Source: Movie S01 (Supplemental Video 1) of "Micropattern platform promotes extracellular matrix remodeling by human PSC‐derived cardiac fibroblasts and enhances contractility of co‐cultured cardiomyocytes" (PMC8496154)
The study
The authors differentiate human induced pluripotent stem cells (line iPS-DF19-9-11T) into cardiac fibroblasts and cardiomyocytes, culture them alone or together on soft silicone (PDMS, 10 kPa) printed with extracellular matrix in defined shapes, and examine cell movement, matrix and cardiomyocyte function.

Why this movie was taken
It is the unpatterned condition in a set of time-lapses of fibroblasts cultured alone; the other conditions are 30 µm matrix lanes and a 15° chevron pattern. Here the soft PDMS is coated with a continuous layer of Matrigel. The cells had been attached for 1 day before imaging. Single panel of transmitted light (the paper says bright field), grayscale, with no fluorescent marker mentioned for this movie. The paper states 13 h of imaging; 131 frames would make about 6 min per frame if evenly spaced, but the interval is not stated and no clock is printed. Scale bar 100 µm.

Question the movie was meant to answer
How do individual cardiac fibroblasts behave and move on a soft, uniformly coated surface without a pattern?

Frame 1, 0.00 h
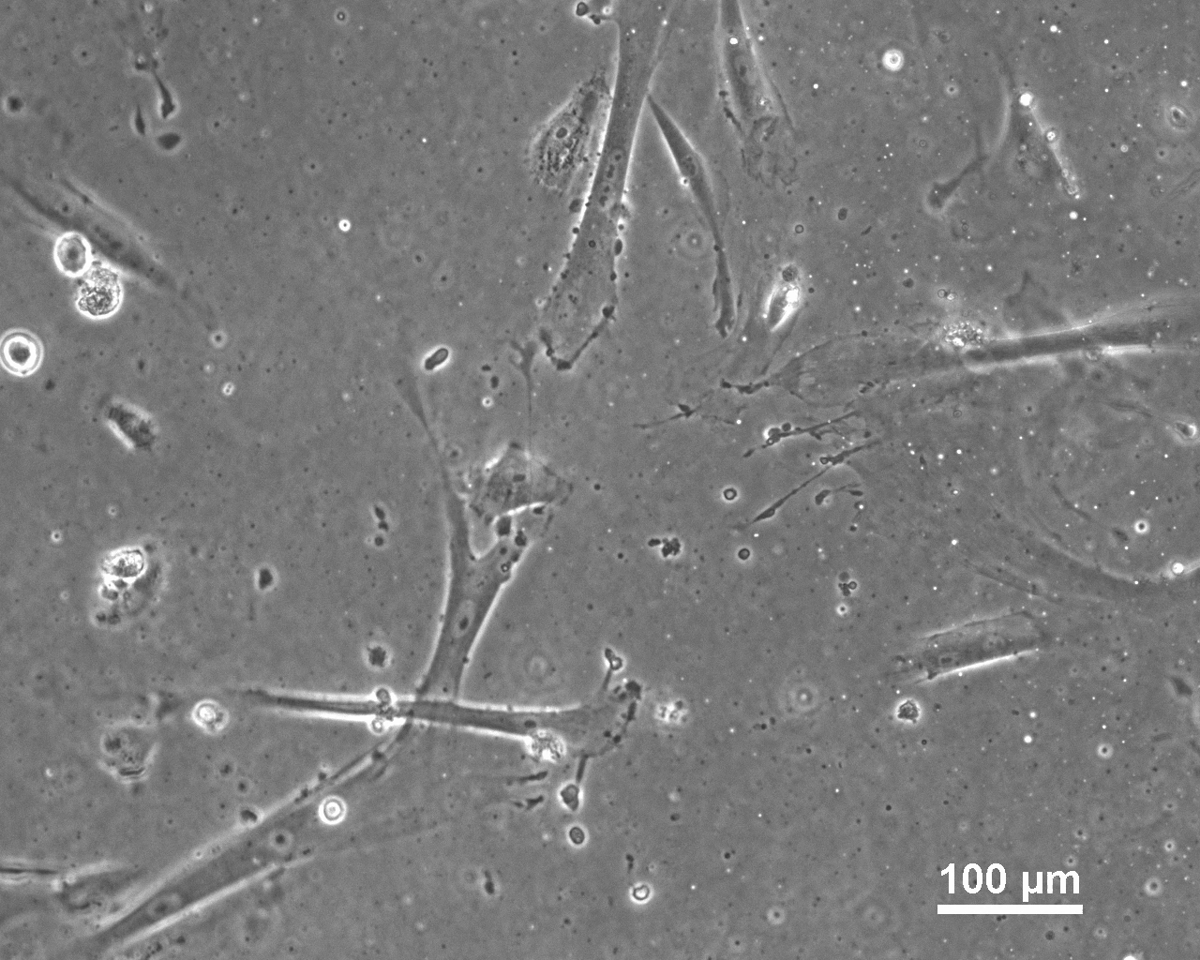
These are human cardiac fibroblasts derived from induced pluripotent stem cells, the heart's matrix-building, mechanically sensitive stromal cells, seeded sparsely on 10 kPa silicone, a stiffness in the range often quoted for heart muscle. In fibroblasts generally, actin polymerisation pushes out a leading lamella, integrins grip matrix ligands (here probably the laminin and collagen IV of Matrigel), and myosin II contracts the body and pulls the tail free. Because the coating is continuous, nothing in the ligand layout tells a cell where to go; the movie asks what direction, shape and persistence the cells choose by themselves.

After a day of attachment, many cells are well spread and already polarised. Several are spindles some 200–300 µm long, with oval nuclei visible in the thicker bodies, and some flare at one end into a thin fan with a dark, beaded margin, probably a ruffling front, though direction cannot be judged from one frame. One cell forks into two arms, as if holding competing protrusions. Long axes point in many directions and two cells cross, so there is no common alignment. Slender strands near some tips could be retraction fibres or deposited matrix. Bright, round cells are weakly attached, dying or possibly dividing; smaller granular bodies are probably remnants of dead cells.

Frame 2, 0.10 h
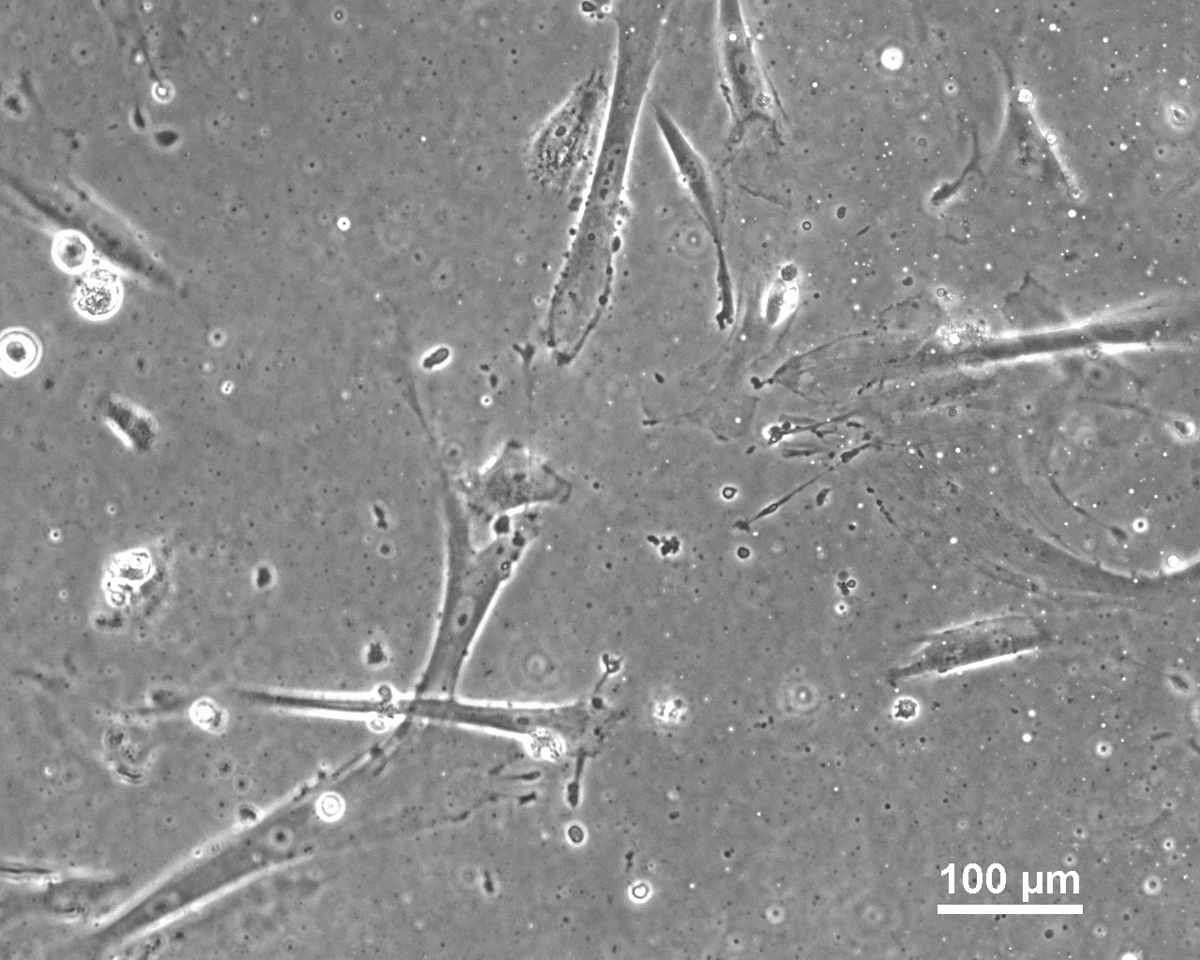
The fibroblasts are remodelling their edges while their bodies stay put, so over about 6 min (if frames are evenly spaced) this is protrusion turnover rather than migration. The nuclei of the forked cell and the long upper spindle have barely moved, yet the crossing cell has lost most of its fan: the beaded arc is gone, leaving a blunter end with spiky remnants. The upper spindle's fan has narrowed, and the pointed tip of the broad cell to the right has drawn back roughly 20 µm.

This supports the dark margins being active ruffles, where poorly anchored lamella folds up and is swept rearward by actin flow and myosin pull. A very thin sheet could still lie beyond them, nearly invisible without a label. Along the lower cell, a beaded line now marks the edge of a faint sheet, probably another ruffling lamella. Withdrawal dominates, but one interval cannot distinguish exploratory cycling from a disturbance at the start of imaging.

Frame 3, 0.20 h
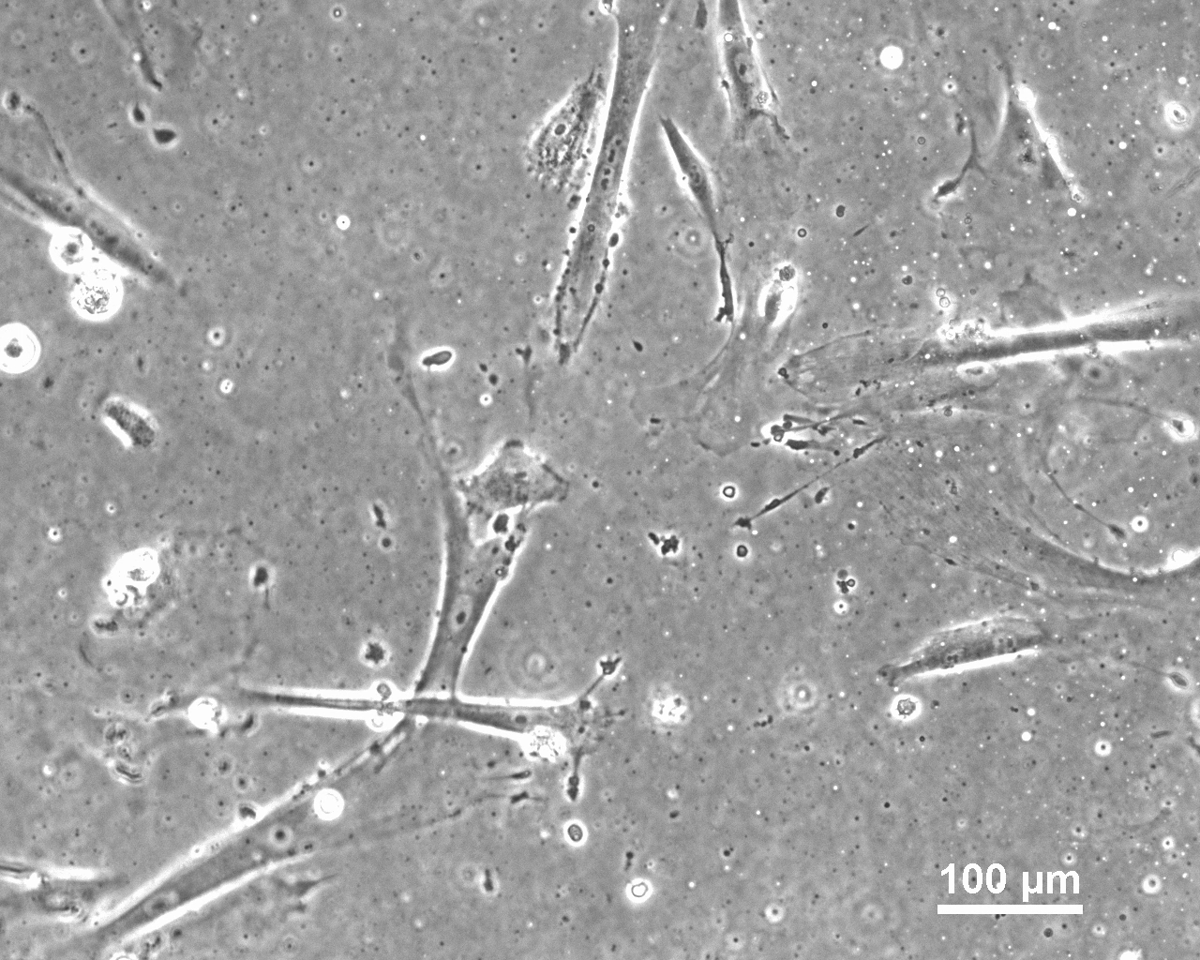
The fibroblasts are still cycling their margins while their bodies hold position: the nuclei of the forked cell and long upper spindle are essentially where they were. Withdrawal continues at several ends. The upper spindle's beaded fan has narrowed further, its neighbour has lost most of its ruffled fringe, and the tip of the broad cell to the right has pulled back another 20 µm or so. That fits folded, poorly anchored lamella being drawn in by actin flow and myosin, while established adhesions probably hold the rest of the cell.

Protrusion is not absent, though. Below the compact bright cell in the centre, a faint veil has changed outline, and its edge is now clearer toward the neighbouring tips, suggesting that lamella is being redistributed. New dark flecks around the crossing cell's left end and the nearby granular body may be ruffles on very thin sheets, so that body may not be dead debris. The whole field has brightened by nearly a third since the start, and halos are stronger, so some thin structures may only have become easier to see.

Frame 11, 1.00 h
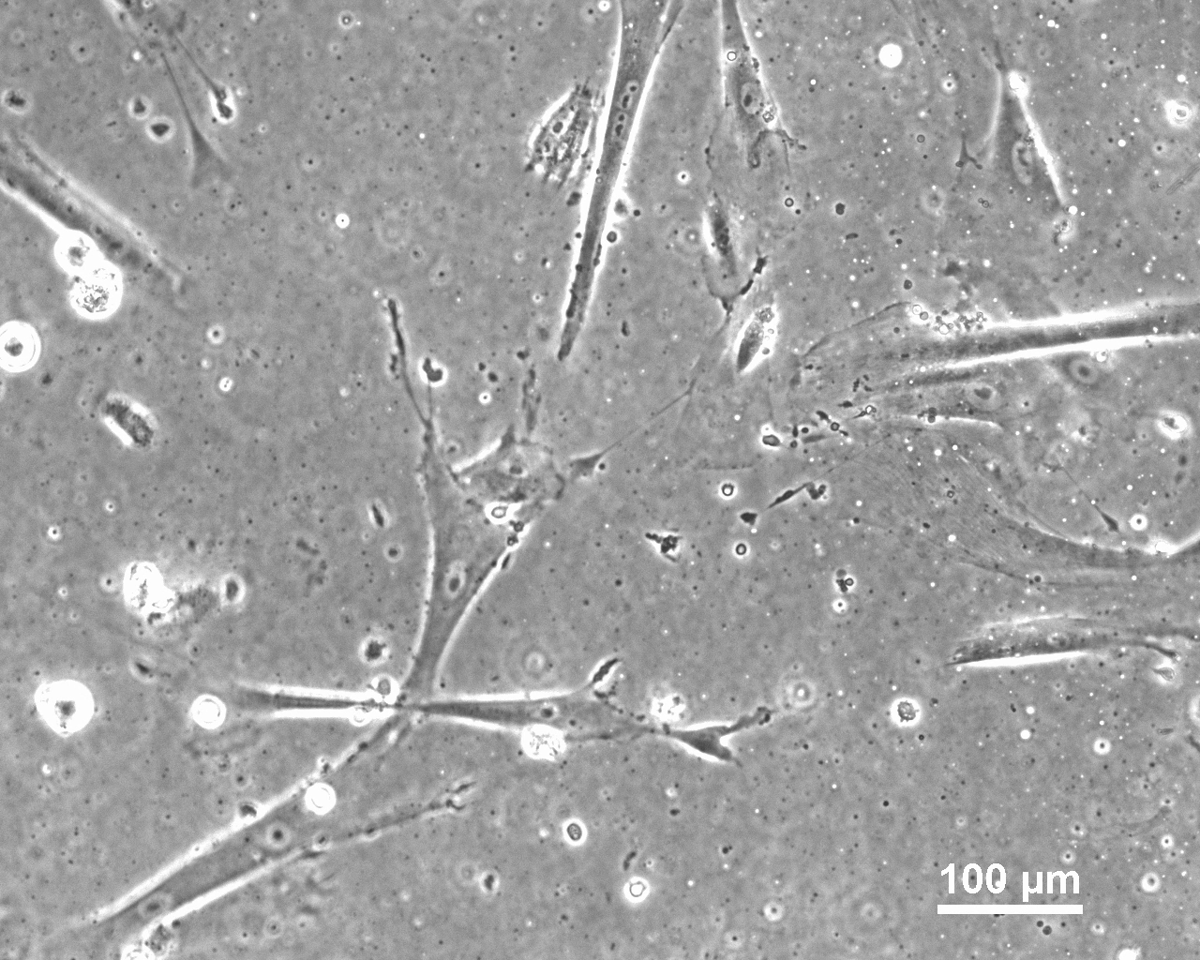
The fibroblasts have moved from edge turnover to real migration, each along its own axis, as expected where the coating gives no direction. The small upper spindle has advanced some 40–50 µm toward its ruffled lower tip while its rear was drawn in, probably by myosin II once adhesions there let go. The forked cell's nucleus has shifted about 25 µm toward its arms.

Protrusion can far outrun the body: the crossing cell's tip has gained roughly 100 µm while its midsection stayed put. The veil below the bright central cell has condensed into a long process whose flared tip now reaches the compact cell.

The upper spindle's beaded lower end, which I called a probable front, now looks like a tail: it has tapered in place while the nucleus moved away.

The granular body left of the crossing cell was alive. It drew up into a spindle, then rounded within about 12 minutes, consistent with mitotic entry, though detachment or death remains possible.

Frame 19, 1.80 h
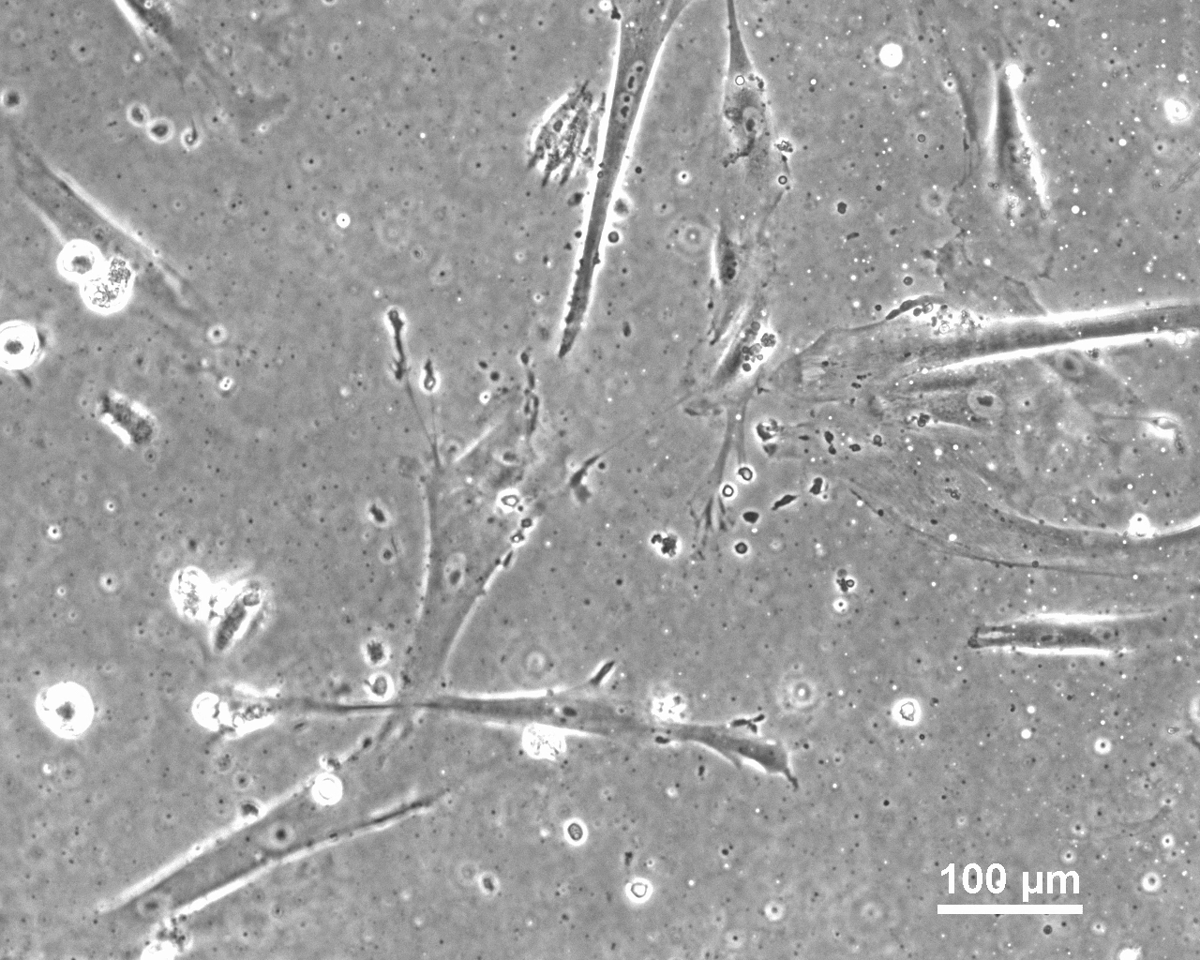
The crossing fibroblast is moving material toward its leading arm and settling on one front. It first held two protrusions: a downward fan spread until about 1.5 h, then collapsed within about 6 min as a single flared tip took over. The formerly thin neck behind that tip is now thick and continuous. Between about 1.1 and 1.3 h its opposite arm thinned to a taut thread ending in a bright granular mass. Release of poorly held adhesions under myosin tension would explain this, but that mass could be a second cell rounding up, so full polarisation remains a guess.

Elsewhere, cells switch between states. The bright central cell has flattened; its long process has thinned to a thread that still reaches the tip beside the compact cell, while a branched process goes out in a new direction. The compact cell beside the forked arms has thinned and the forked nucleus has stalled. The upper-left spindle has drawn its rear into view while probing ahead.

The cell that rounded at the far left has stayed spherical since about 1.0 h, with a steady outline and no blebs or fragments. That favours mitosis over death. In other cells, adhesion to matrix, including Matrigel, weakens as mitosis begins, which lets the cell round up (PMC10104879). The granular cell with the bright clump is a different cell; it has only elongated and shifted.

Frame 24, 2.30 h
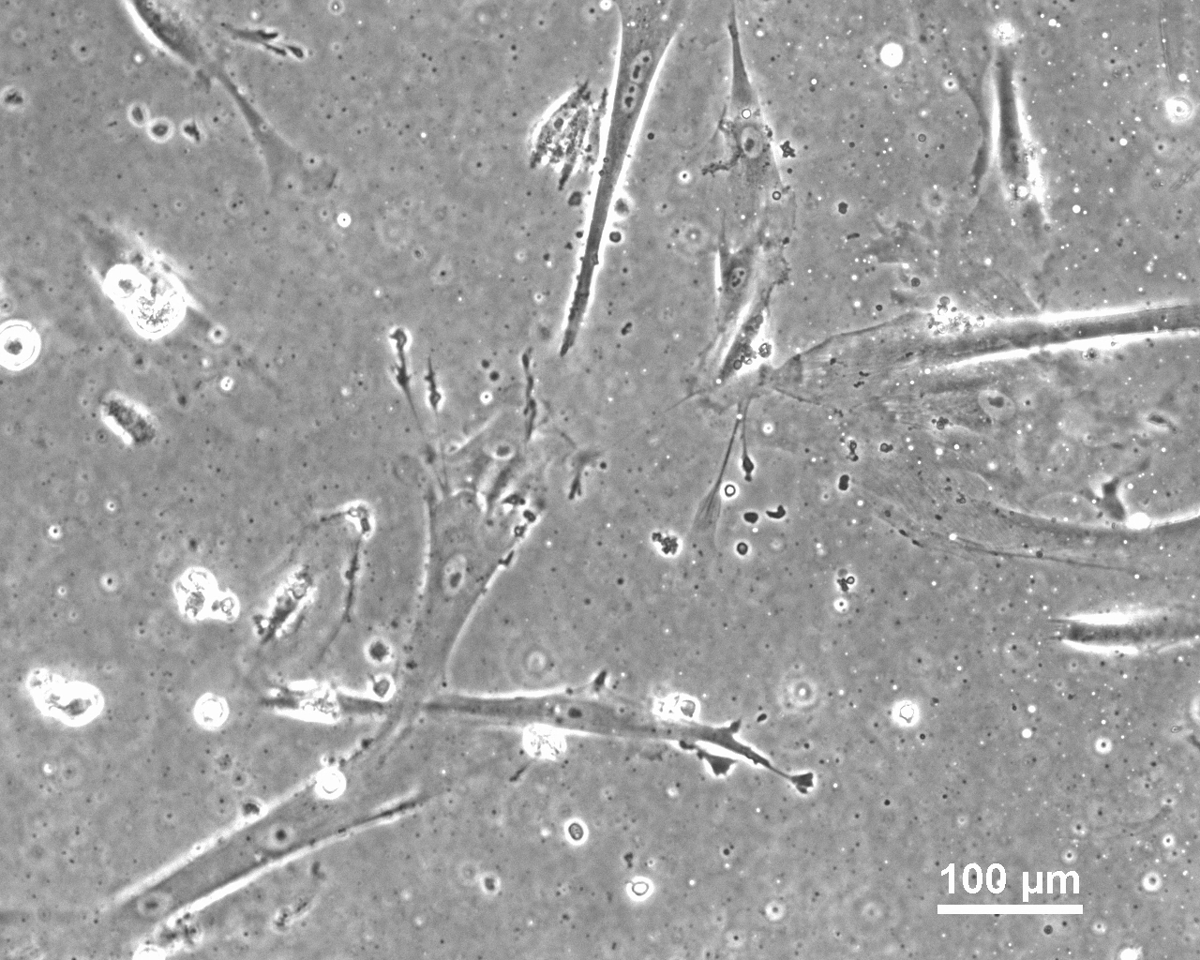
A fibroblast at the far left is dividing. It stayed spherical until 1.9 h, lengthened at 2.0 h, showed a waist by 2.1 h and is now two-lobed, as expected when the spindle elongates and an actomyosin ring constricts the cell. Neither chromosomes nor ring are labelled, but an hour of smooth roundness followed by a single split fits mitosis better than apoptotic blebbing.

Other cells are letting go of their tails in jumps. The spindle at the lower right held its rear end until about 2.1 h, then lost roughly 55 µm within 6 min. The spindle under the bright round cells did the same near 2.3 h, its rear shortening by about 45–70 µm while those cells rode forward with it. Tension probably builds on old adhesions until they fail together.

Spreading is slower. The upper-left cell has extended a long, flared process, and the granular cell has flattened. Beaded ruffles gathered ahead of it and now outline a thin fan reaching toward the forked cell, supporting my idea of nearly invisible sheets beyond the dark margins.

The crossing cell's "opposite arm" is more likely a second cell: its granular body has moved inward and bears its own pointed process, so the polarisation reading loses support.

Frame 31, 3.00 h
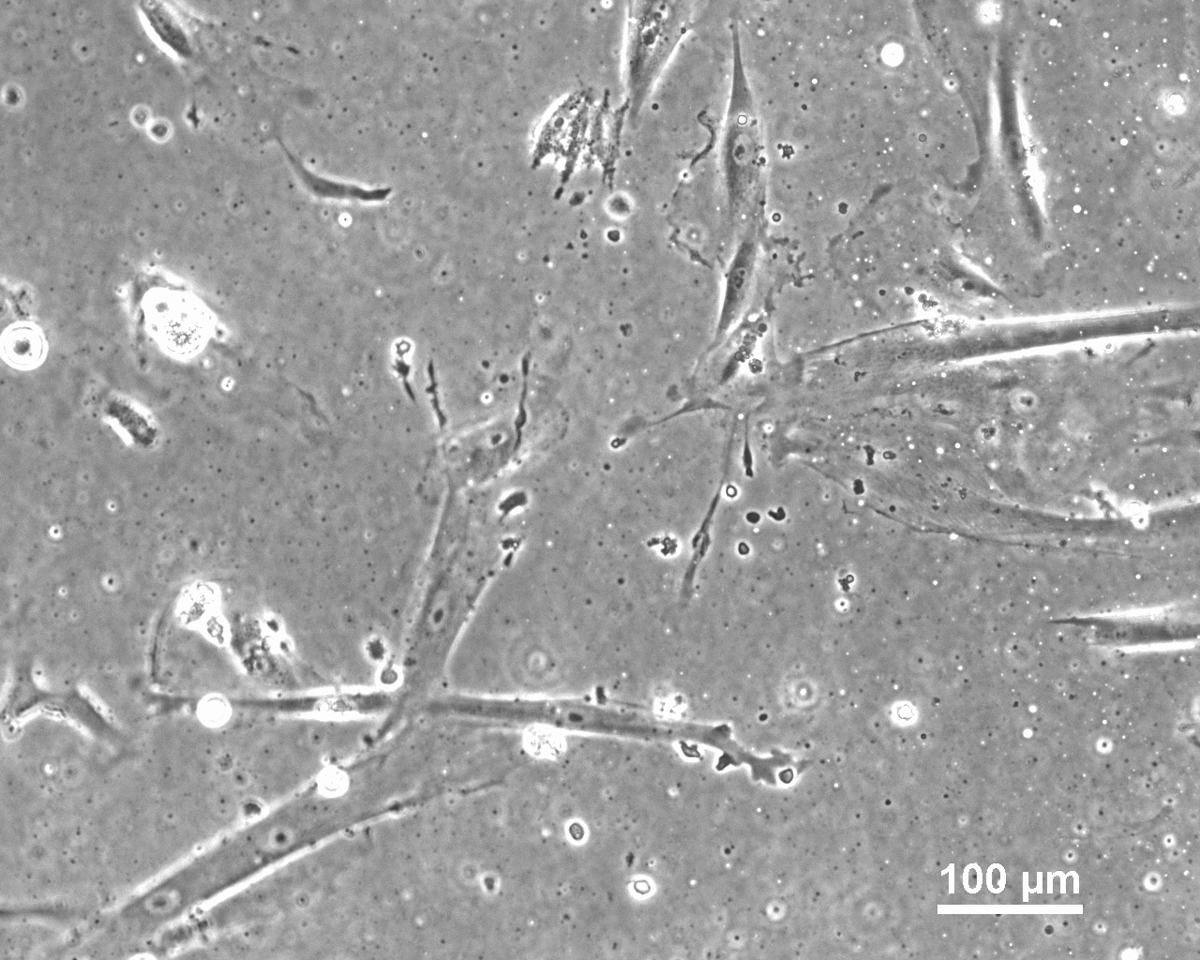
The dividing cell has become two. By 2.4 h a bright cleft separated two dark bodies, and by 2.6 h each was spreading with its own processes while they still touched at one point, possibly a midbody. The daughters regripped the coating within about half an hour of the first waist, so these cells divide and readhere on soft silicone.

Stored tension is also releasing dramatically. The long upper spindle, in which two oval nuclei show, held its tapered tail until 2.8 h, then lost roughly 165 µm of it within about 6 min, leaving granules along its old edge. This confirms that end as the rear and fits adhesions failing together, with elastic recoil adding to myosin contraction. The two nuclei could mean a binucleate cell or two cells overlapping.

The neck behind the upper-left cell's advancing process thinned until no link was visible, leaving a curved, dark-edged piece on its own. It may be a nucleus-free fragment, though a hidden tether or a second small cell is possible. The granular cell's fan collapsed onto its body by 2.6 h, while the cell beneath it extended away from the crossing. The forked cell's nucleus has reversed about 30 µm from its arms, so its earlier direction did not persist.

